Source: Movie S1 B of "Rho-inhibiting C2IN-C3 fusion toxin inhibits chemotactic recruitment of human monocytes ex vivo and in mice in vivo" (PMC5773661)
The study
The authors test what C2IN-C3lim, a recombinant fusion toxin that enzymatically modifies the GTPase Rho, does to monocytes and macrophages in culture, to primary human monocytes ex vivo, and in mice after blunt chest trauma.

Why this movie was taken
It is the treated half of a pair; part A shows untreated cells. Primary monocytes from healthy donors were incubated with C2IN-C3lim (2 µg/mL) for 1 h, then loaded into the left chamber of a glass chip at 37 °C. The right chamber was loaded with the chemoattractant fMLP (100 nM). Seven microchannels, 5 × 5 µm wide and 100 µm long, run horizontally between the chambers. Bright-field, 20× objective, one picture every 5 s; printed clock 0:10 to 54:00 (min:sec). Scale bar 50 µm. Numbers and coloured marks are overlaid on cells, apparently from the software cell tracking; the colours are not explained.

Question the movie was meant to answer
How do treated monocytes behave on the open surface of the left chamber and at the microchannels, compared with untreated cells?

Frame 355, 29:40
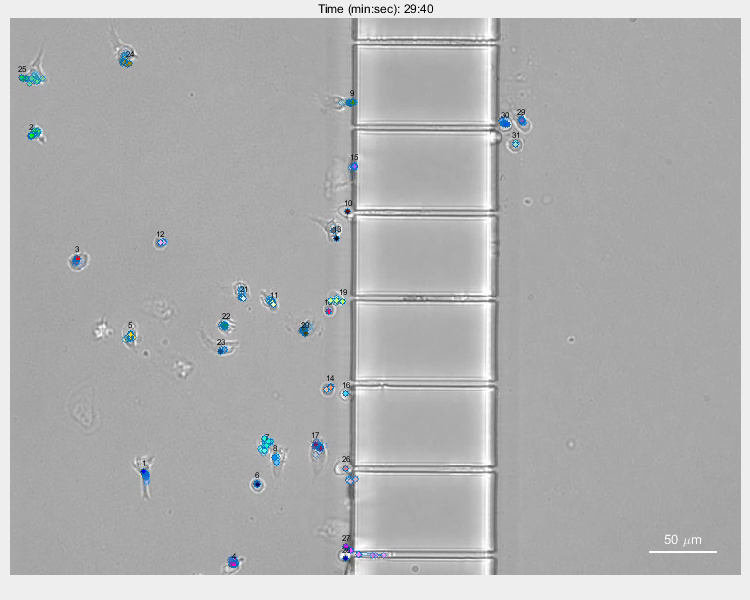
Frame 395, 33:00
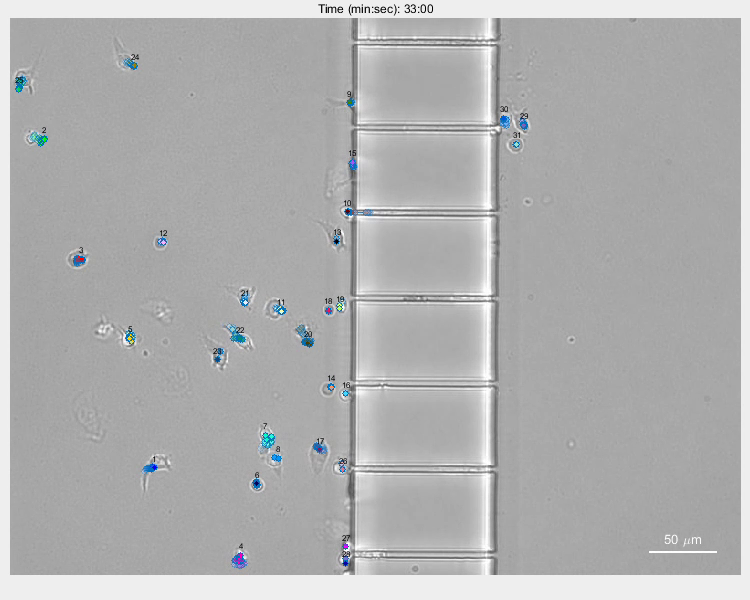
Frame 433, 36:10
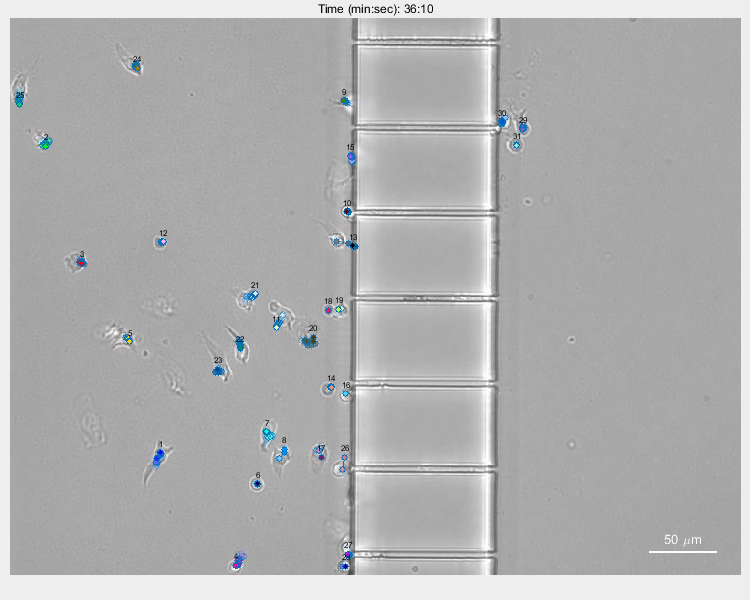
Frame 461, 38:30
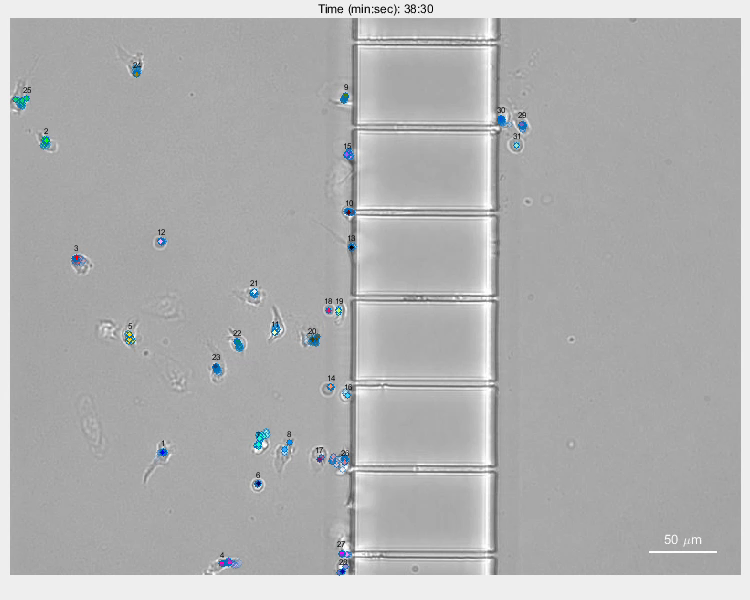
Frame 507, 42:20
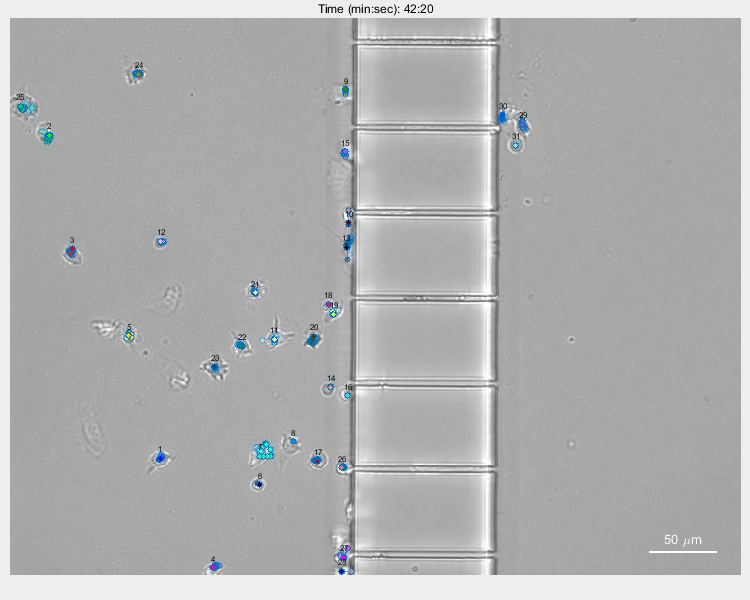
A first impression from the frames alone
Material in separate channels retreats over the same period, and two edges turn back within about a minute of each other. Frames: from about 30:00 the squeezed monocyte beside 26 slides back roughly 30 µm in total, the process beside 27 shortens, and granular material beside 29-31 appears in its channel from the fMLP side. Near 40:30 the cell beside 26 turns toward fMLP again, and the edge beside 29-31 turns at nearly the same time. Yet the cell beside 19 hardly moves. Inference: either pressure between the chambers pushes cells that seal the channels, or cells respond together to a change in the gradient. The exception at 19 could mean stronger adhesion there. If it is flow, part of the apparent channel migration in this assay is passive.

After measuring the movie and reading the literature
Contents of separate channels reverse together: probably flow
About 39.6 minutes into one chemotaxis movie, material in three of seven narrow channels reversed direction within about 20 seconds and a squeezed cell in a fourth followed a minute later, which is best explained by a small, unmeasured pressure change in the chip rather than by the cells.

Monocytes treated with a Rho-modifying toxin face seven 5 µm channels leading to fMLP. The first reader saw material in separate channels retreat and two edges turn back near 40:30. The turn is real; the cause cannot be proved from this file, because there are no beads, pressure record or deliberate pressure step.

In 3 of 7 channels (1, 2, 5) faint material drifts away from fMLP for many minutes and turns at 39.5-39.67 min. All six features followed there change speed by +2.4 to +6.4 µm/min at 39.6 min, and by no more than about 0.55 at three comparison times. The cell in channel 6, beside label 26, turns a minute later. Channel 4, beside label 19, changes weakly. Channel 3 does not reverse, and one of its features moves the other way. Channel 7 loses its contents abruptly at that moment and cannot be judged.

Outside the channels the evidence is narrower than I first wrote. One loose speck approached the right mouth of channel 1 until 39.5 min and was then pushed out, fastest at first. In an unselected count, 7 of 86 spots stepped outward, all near channels 1-2; 2 stepped the other way, and none of 28 far spots moved. Some specks were already creeping outward beforehand.

The best reading is a small pressure change moving fluid and loose material in channels 1, 2 and 5, about 75% likely. Fine specks in channel 5 are not recognisable cells, and channels 2 and 5 are about 180 µm apart. A syringe pump and tubing were attached. Pulling by cells or strands is the main rival near channels 1-2, but no link to channel 5 is seen. Stage shift is excluded, and the turn begins before the sharpness reset at 40:10.

Flow is not everything. From about 5 to 20 min the cells in channels 4 and 6 advanced toward fMLP while other channels came to drift the opposite way, so these two probably crawled. The late turn of the channel 6 cell may be a response or slow relaxation; one cell cannot tell.

The untreated movie shows no shared reversal (0 of 1), but few of its channels are occupied then.

The source passages and Figs 4 and 5 do not report this. Passive tracers in such channels are known (PMC7220926), and so is pressure-driven reversal (PMC11495937). What remains is a probable assay artefact in one movie. It does not overturn the paper's comparison, whose movie caption says speed was computed in the left chamber.

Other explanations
1. Strands or cells pulling the material (about 12%). For: all 7 outward-stepping outside spots lie near channels 1-2 and cells 29-31, and the material stretches. Against: channel 5 turns at the same time about 180 µm from channel 2, with no link seen.
2. Shared cell response to a changed fMLP gradient as the main cause (about 5%). For: channel 6 is a cell and turns about 1 min late. Against: specks in channel 5 and the speck outside channel 1 turn first. Open for channel 6 alone.
3. Active reversal by the channel 6 cell after the pressure change (about 12%, in addition to flow). For: the delay; PMC11495937 shows confined cells reversing under pressure. Against: slow relaxation of a stretched cell fits equally, and the turn is downstream by inference, not upstream.
4. Cells pushing fluid within their own channel (PMC7220926). Possible in single channels; does not predict one turning time in three.
5. Stage shift, focus, compression or overlay (about 3%). Against: static pillars, onset before the 40:10 reset, no change at the 50.2 reset. The abrupt channel 7 loss could be compression or overlay.
6. Chance (under 3%, inferred from three channels plus one speck).

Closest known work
Nearest: PMC7220926 (opened, passages). Human neutrophils in 5 × 5 µm channels, with red cells and beads as tracers showing fluid displaced ahead of a moving cell. Same: channel size and passive tracers. Differs: driven by a cell in its own channel.
PMC11495937 (opened, passages): imposed pressure makes a fraction of tightly confined cells reverse upstream. Same: pressure and reversal in tight channels. Differs: deliberate, active, upstream.
PMC4848558 (opened, passages): Rho-inhibited human monocytes still move to fMLP in loose matrix but need Rho in confinement; nothing on flow in the passages read.
PMC5773661 (source, opened): no mention found.
Left as new: only that this published movie contains a probable flow transient shared by three channels.

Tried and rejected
Whole-window velocity lost channel 1 in the fast phase; replaced by feature tracks. The channel 5 feature track jumped between lines; the zoomed kymograph replaced it. An automatic step count gave three channels stepping right at 38.9-40.4 min but also at 10.4-13.1 min, where brightness and compression steps occur, so it is not evidence. Tracker A locked on static texture; replaced by a peak follower. Threshold extents of channels 4 and 6 were unreliable. Left-chamber frame difference rose at 40-43 min with no directed shift of open-surface texture. My first wording, that loose specks generally reversed, was too wide: the unselected count supports outward steps in 7 of 86 points near channels 1-2 and reversal in very few. The roughly 30 µm slide of channel 6 was not measured separately.

